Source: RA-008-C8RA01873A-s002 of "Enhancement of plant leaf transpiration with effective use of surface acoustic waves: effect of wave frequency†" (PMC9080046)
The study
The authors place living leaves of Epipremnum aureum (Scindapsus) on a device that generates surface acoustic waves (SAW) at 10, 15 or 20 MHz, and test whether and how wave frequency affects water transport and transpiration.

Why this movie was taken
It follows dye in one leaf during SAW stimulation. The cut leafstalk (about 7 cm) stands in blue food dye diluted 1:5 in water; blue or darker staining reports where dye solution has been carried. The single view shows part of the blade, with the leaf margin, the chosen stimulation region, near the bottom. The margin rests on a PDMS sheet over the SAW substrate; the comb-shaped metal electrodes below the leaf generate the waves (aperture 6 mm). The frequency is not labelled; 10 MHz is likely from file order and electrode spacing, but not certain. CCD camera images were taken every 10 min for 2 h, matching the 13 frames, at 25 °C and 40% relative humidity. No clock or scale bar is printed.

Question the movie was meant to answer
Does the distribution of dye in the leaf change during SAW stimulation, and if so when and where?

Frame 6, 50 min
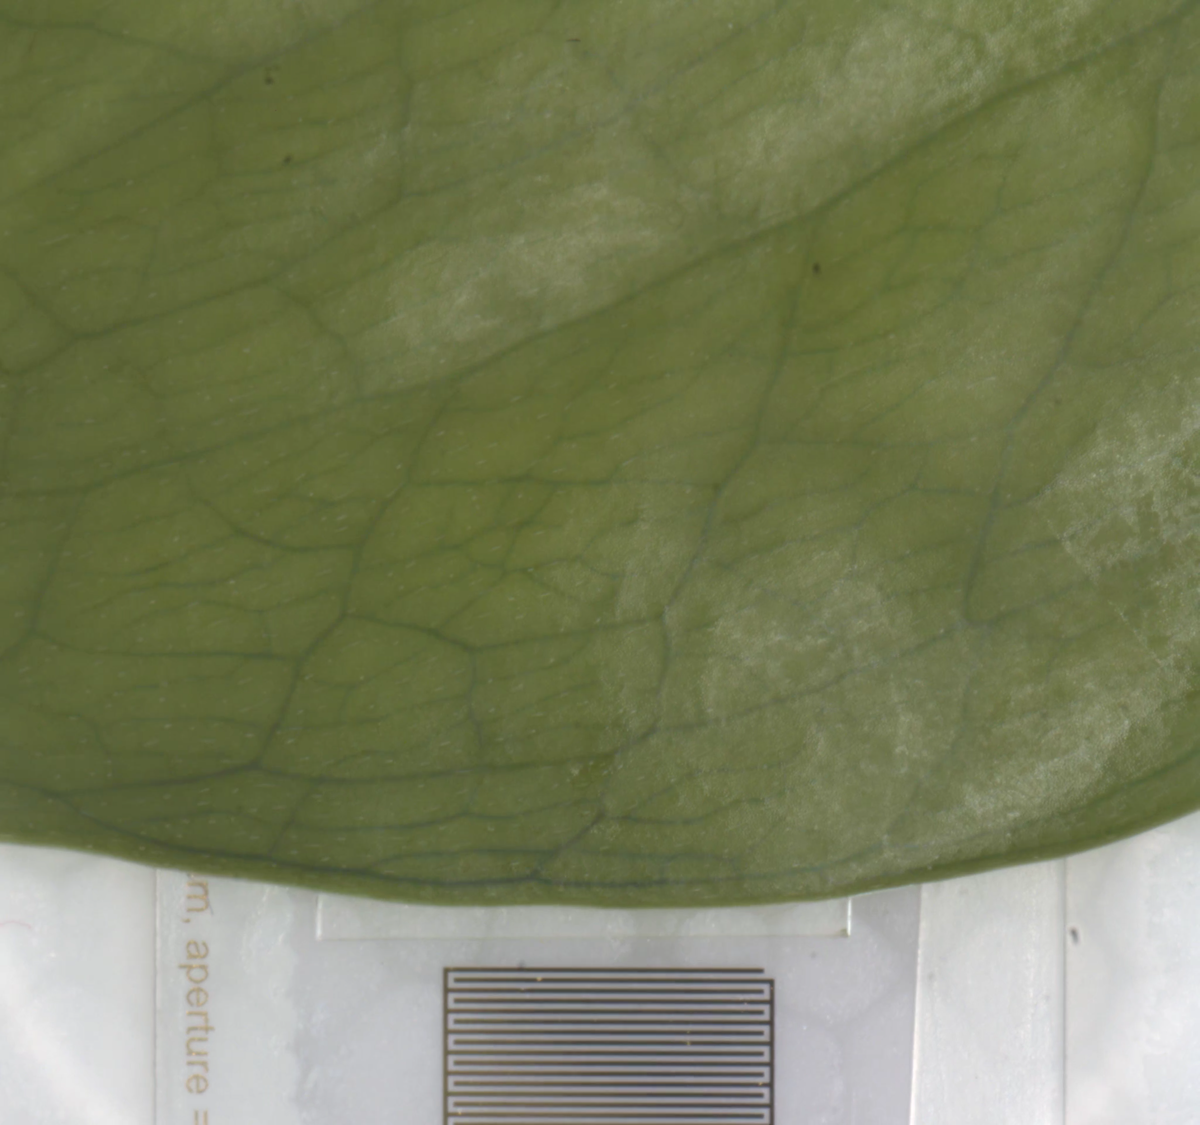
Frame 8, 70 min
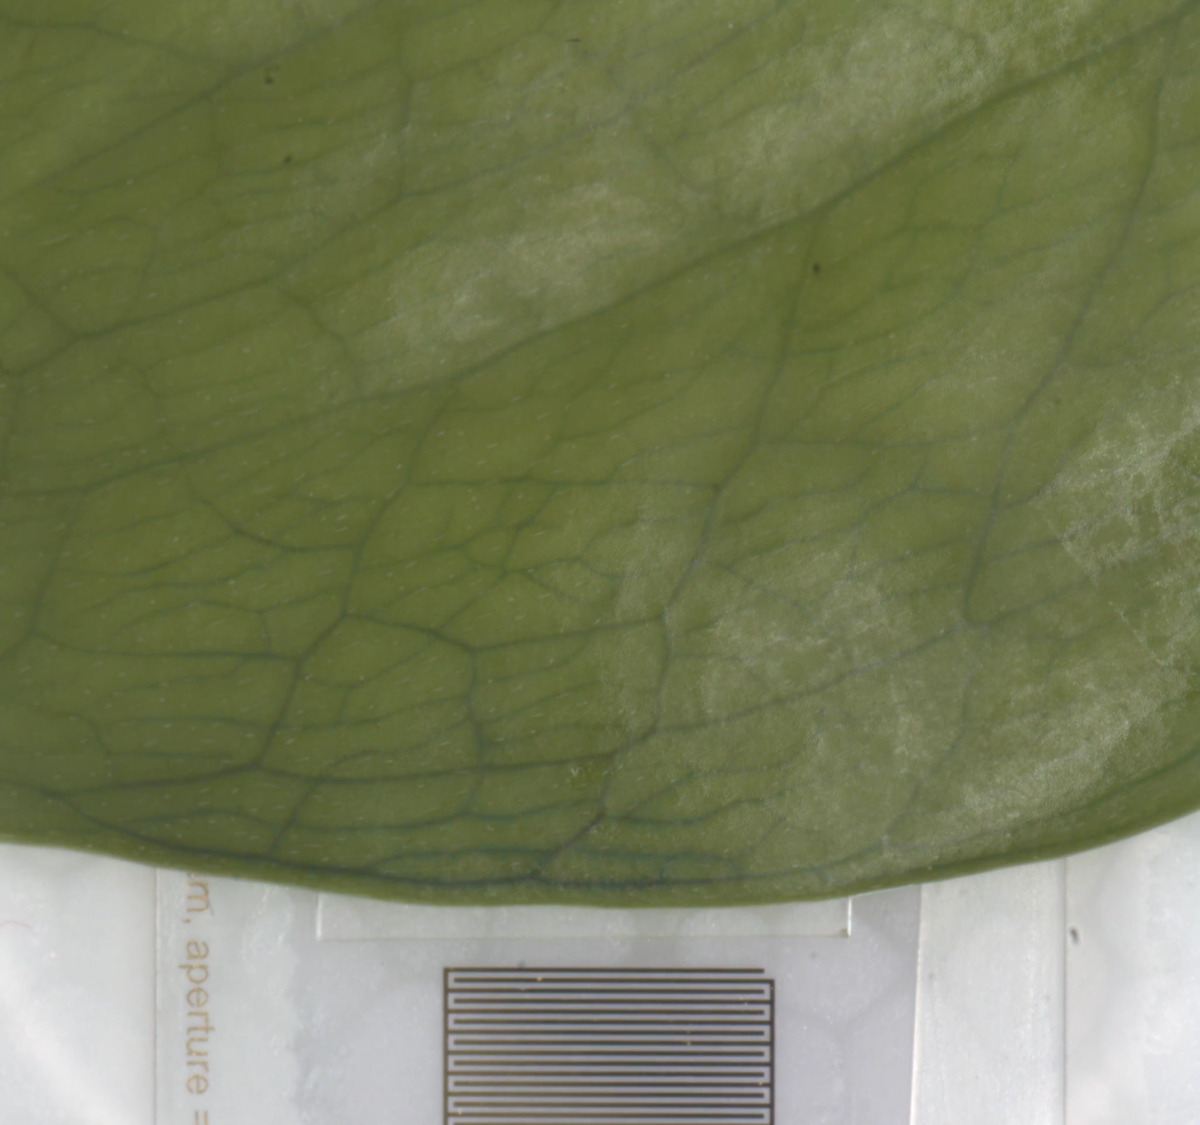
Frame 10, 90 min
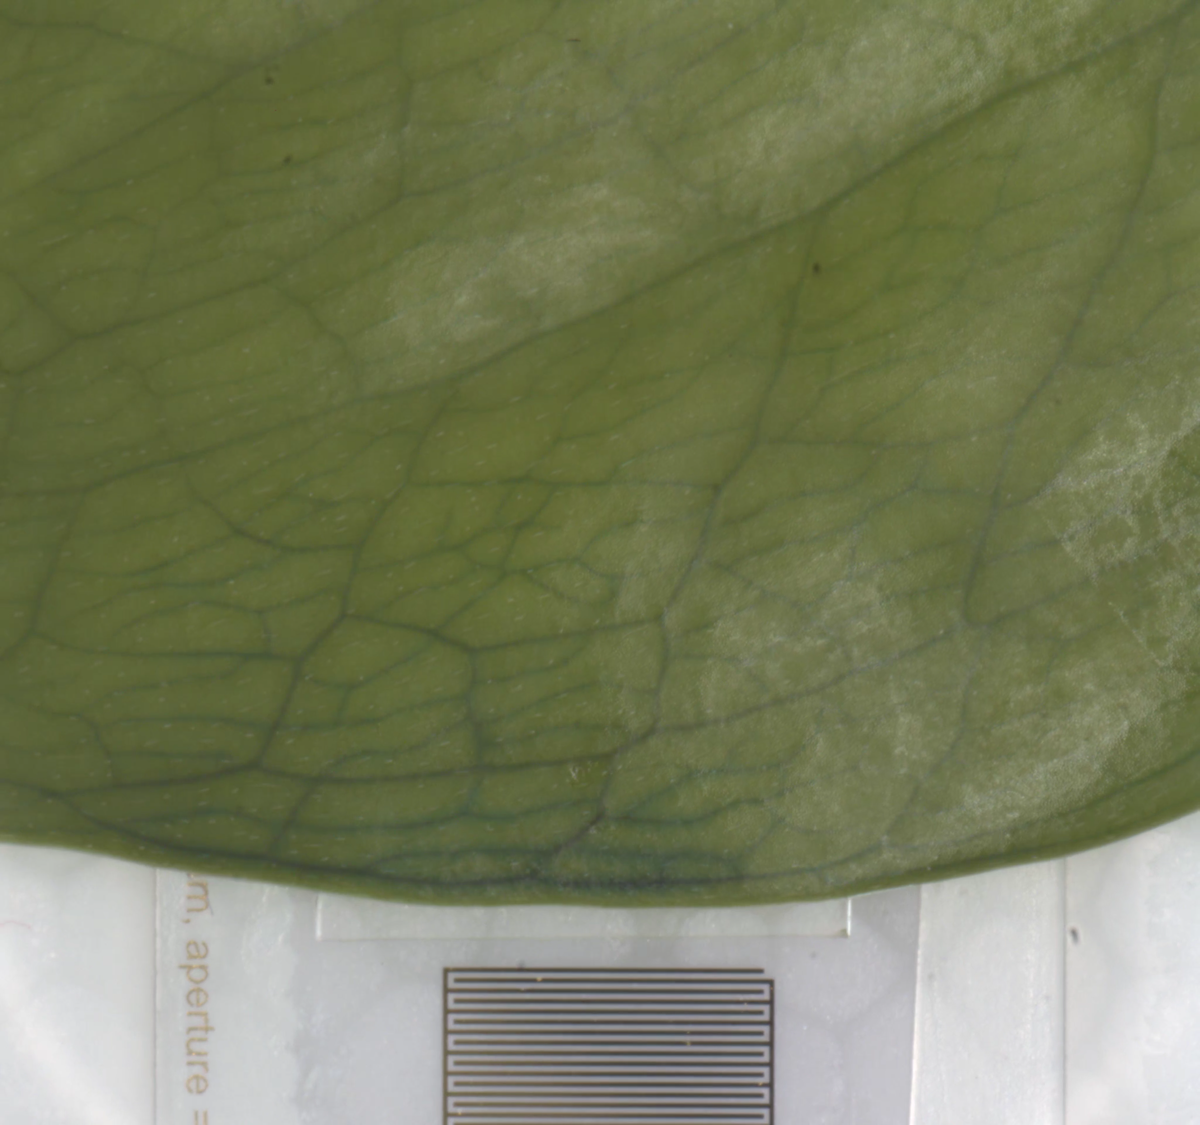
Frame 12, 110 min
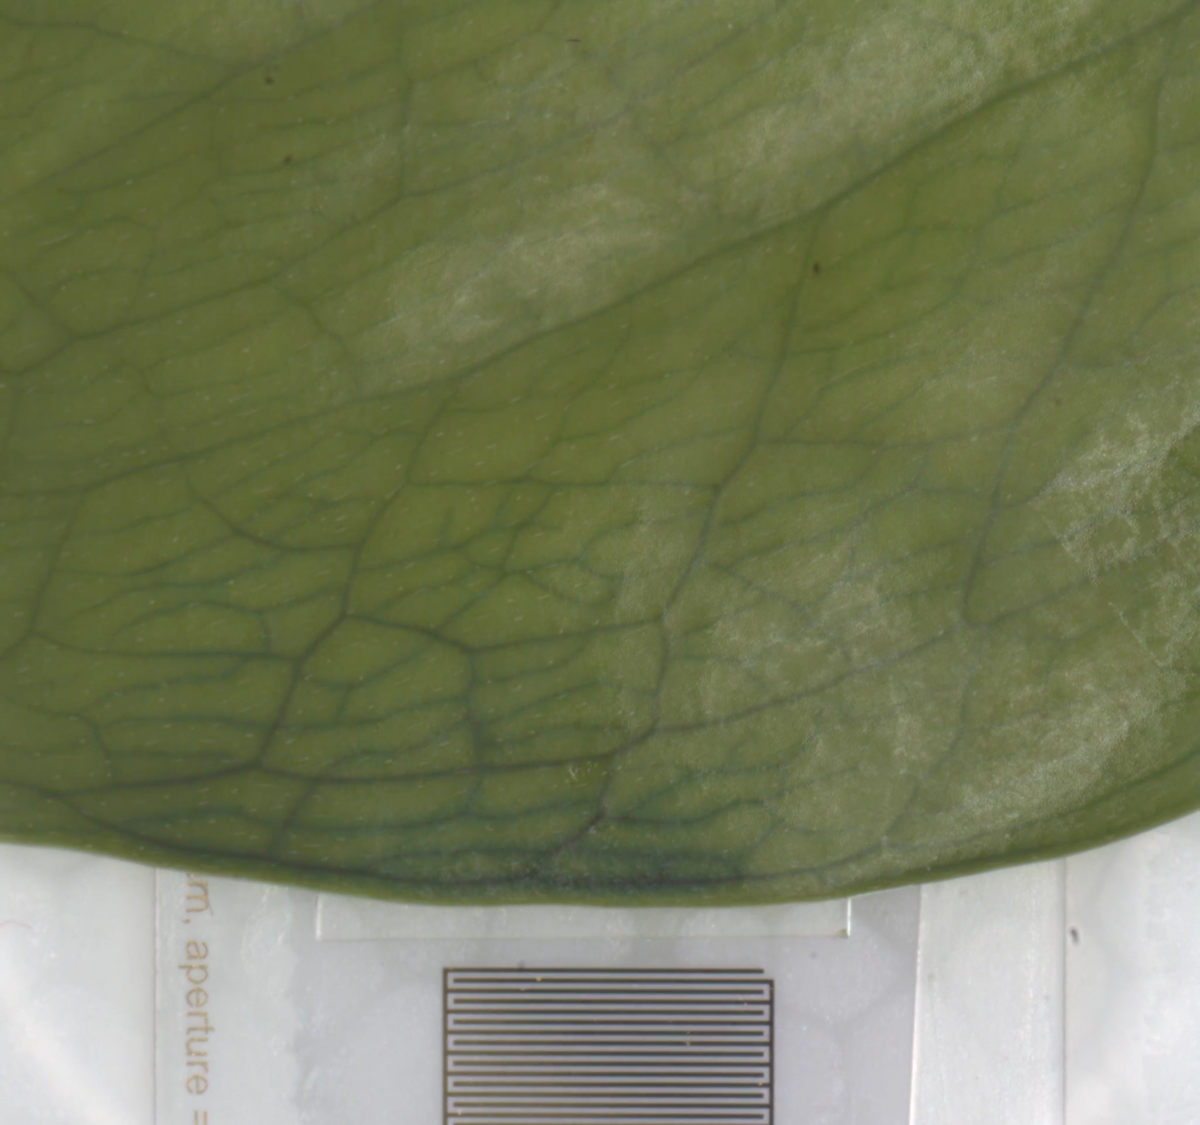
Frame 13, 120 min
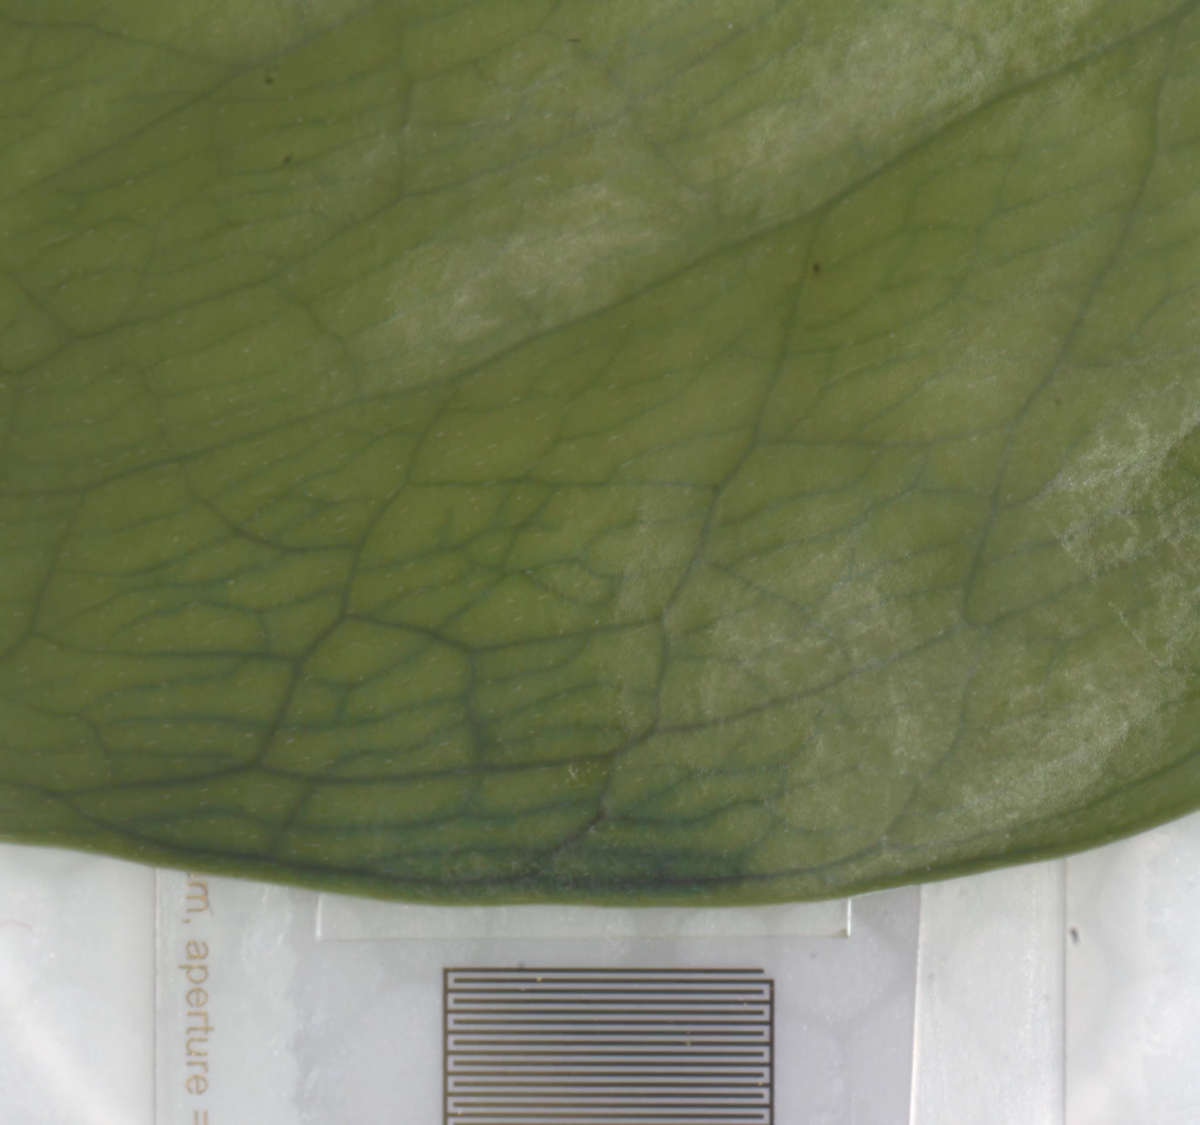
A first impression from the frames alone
The strip's abrupt end is set inside the marginal vein before dye leaves it, then stays pinned. Seen: at 50-60 min, before clear tissue staining, the thick dark stretch of marginal vein already stops close to where the diffuse strip later ends, and the vein continues beyond only as a narrow line. From 70 to 120 min the strip darkens and thickens but this end hardly moves. The parallel side veins just inward also lose their strong stain near the same position. Known: in a looped vein network, streams from two feeders can meet at a low-flow point. Inference: the boundary may be a hydraulic watershed between vein sectors, with dye trapped on one side, rather than only the edge of the wave path. The two could also coincide by chance or act together. Glare begins near this end and may hide weak stain beyond it.

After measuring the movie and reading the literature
Dye strip lengthens, then stalls near vein junction
In a leaf treated with sound waves, the dark dye-filled stretch of the edge vein did not have a preset end but lengthened, pausing near two side-vein junctions, and the last pause lies so close to the edge of the sound device that this leaf cannot show what stopped it.

Limits first: no wave-off dye movie exists, flow was not measured, and two needed tests came out empty. The boundary's shape did not favour the connecting vein over the electrode line, and early vein contrast showed no watershed minimum. The cause of the strip's end therefore remains open.

The leaf drinks blue dye through its stalk while its margin lies over a surface-wave device. The first reader saw a dark marginal strip with an abrupt end, thought it was set inside the vein before dye leaked out, and suggested two vein streams meeting there.

The abrupt end is real. At 120 min the vein falls from about 0.50 to 0.20 absorbance units across it and the tissue above from 0.34 to 0.04. Drift is small and corrected, and glare cannot hide the missing stain.

The early fixing is not confirmed. At 40-50 min the dark vein stretch stops about 1.6 mm short of its final position and then lengthens. The steepest drop sits near 667, then near 744-750, close to cross-veins at about 665 and 738. One frame, at 70 min, puts it at 712, away from a junction, by the vein trace. Two junctions in one leaf, matched afterwards, are weak evidence. What is nearly fixed is the tissue edge, at 748-756 from 60 min.

The same detector applied to the other two leaves shows the dark stretch lengthening in both, so in 3 of 3 leaves. Pauses are suggested in both, but one coincides with a camera or brightness shift, their relation to junctions was not tested, and neither end is fixed at the finish.

Vein layout or wave path? For layout: the stain fills a vein loop and runs past the electrodes on the left; in s003 it passes the electrode edge by 1.7 mm. For the wave path: this end is within about 0.4 mm of the electrode fingers, and the authors give a phase-error reason for left bias. Half-staining is latest near the end (78 min), as a watershed would give, but so would late concentration at an advancing tip.

The source shows this leaf in Figs 3, 4A, 6A and S5 and measures stain length at 120 min, without tracking its end. The nearest other paper opened reports evaporative dye concentration in a spot as wide as the wave. This is a modest local detail of that known effect. Shifting the device along one margin, with two tracers, would decide.

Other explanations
1. Wave path or heated zone alone (about 30%). For: the end lies within about 0.4 mm of the electrode edge; in rose the spot was as wide as the wave (PMC5374464); in s004 the final right end (470-486) lies near that device's left edge (457). Against: the left end here is not bounded by the electrode; s003 passes its right edge (727) by about 1.7 mm; most s004 stain lies outside the aperture. The authors attribute leftward bias at 10 and 20 MHz to phase error, which weakens this objection.
2. Hydraulic watershed, streams meeting (about 12%). For: half-staining is latest near the end (78 min at x=730; 30-42 at 280-550; 38-47 at 850-970) and the late/early gain peaks there at 2.16; the vein beyond is stained early. Against: early vein contrast has no unique minimum there, and late concentration at an advancing tip gives the same delay. The needed test, two tracers or flow direction, cannot be run on this movie.
3. Uneven leaf contact or tape (about 4%): visible PDMS and tape edges do not line up with the end; contact is not visible.
4. Glare (under 3%): a check. 
5. Drift or display artefact (under 2%): a check.

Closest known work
Nearest opened besides the source: PMC5374464 (passages), rose leaf on a roughly 10 MHz, 2 mm wide SAW. Same: dye appears in large veins, then tissue, and concentrates by local evaporation. Different: spot matched to wave width; in the passages read, no stepwise lengthening of a marginal vein or pause at junctions. Source PMC9080046 (opened): same leaf and stain extent, no end tracking. Left as new: only the lengthening of the dark marginal-vein stretch (3 leaves) and its pauses near two junctions (1 leaf). Not opened, abstracts only: PMC7889512 (model of water and solute transport in reticulated leaf veins), PMC10029807 (reticulation versus sectoriality). Searches in checks found no closer paper, but cover only titles and abstracts of open papers.

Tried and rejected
Boundary shape against connecting vein or electrode line: no discrimination. Early arrival as watershed test: no unique minimum, 10-min sampling too coarse. Glare: rejected. Vein tracing in the other movies: rejected, because the trace left the marginal vein near x=773 (s003) and 456-470 (s004), making false stalls there; replaced by a band detector run on all three leaves, which recovers the main movie's two pause positions. That detector's half-height in the main movie at frames 5-6 (817-824) is captured by a bright right-hand vein and is not used. My earlier statement that no other movie showed stepping was too strong and is corrected.

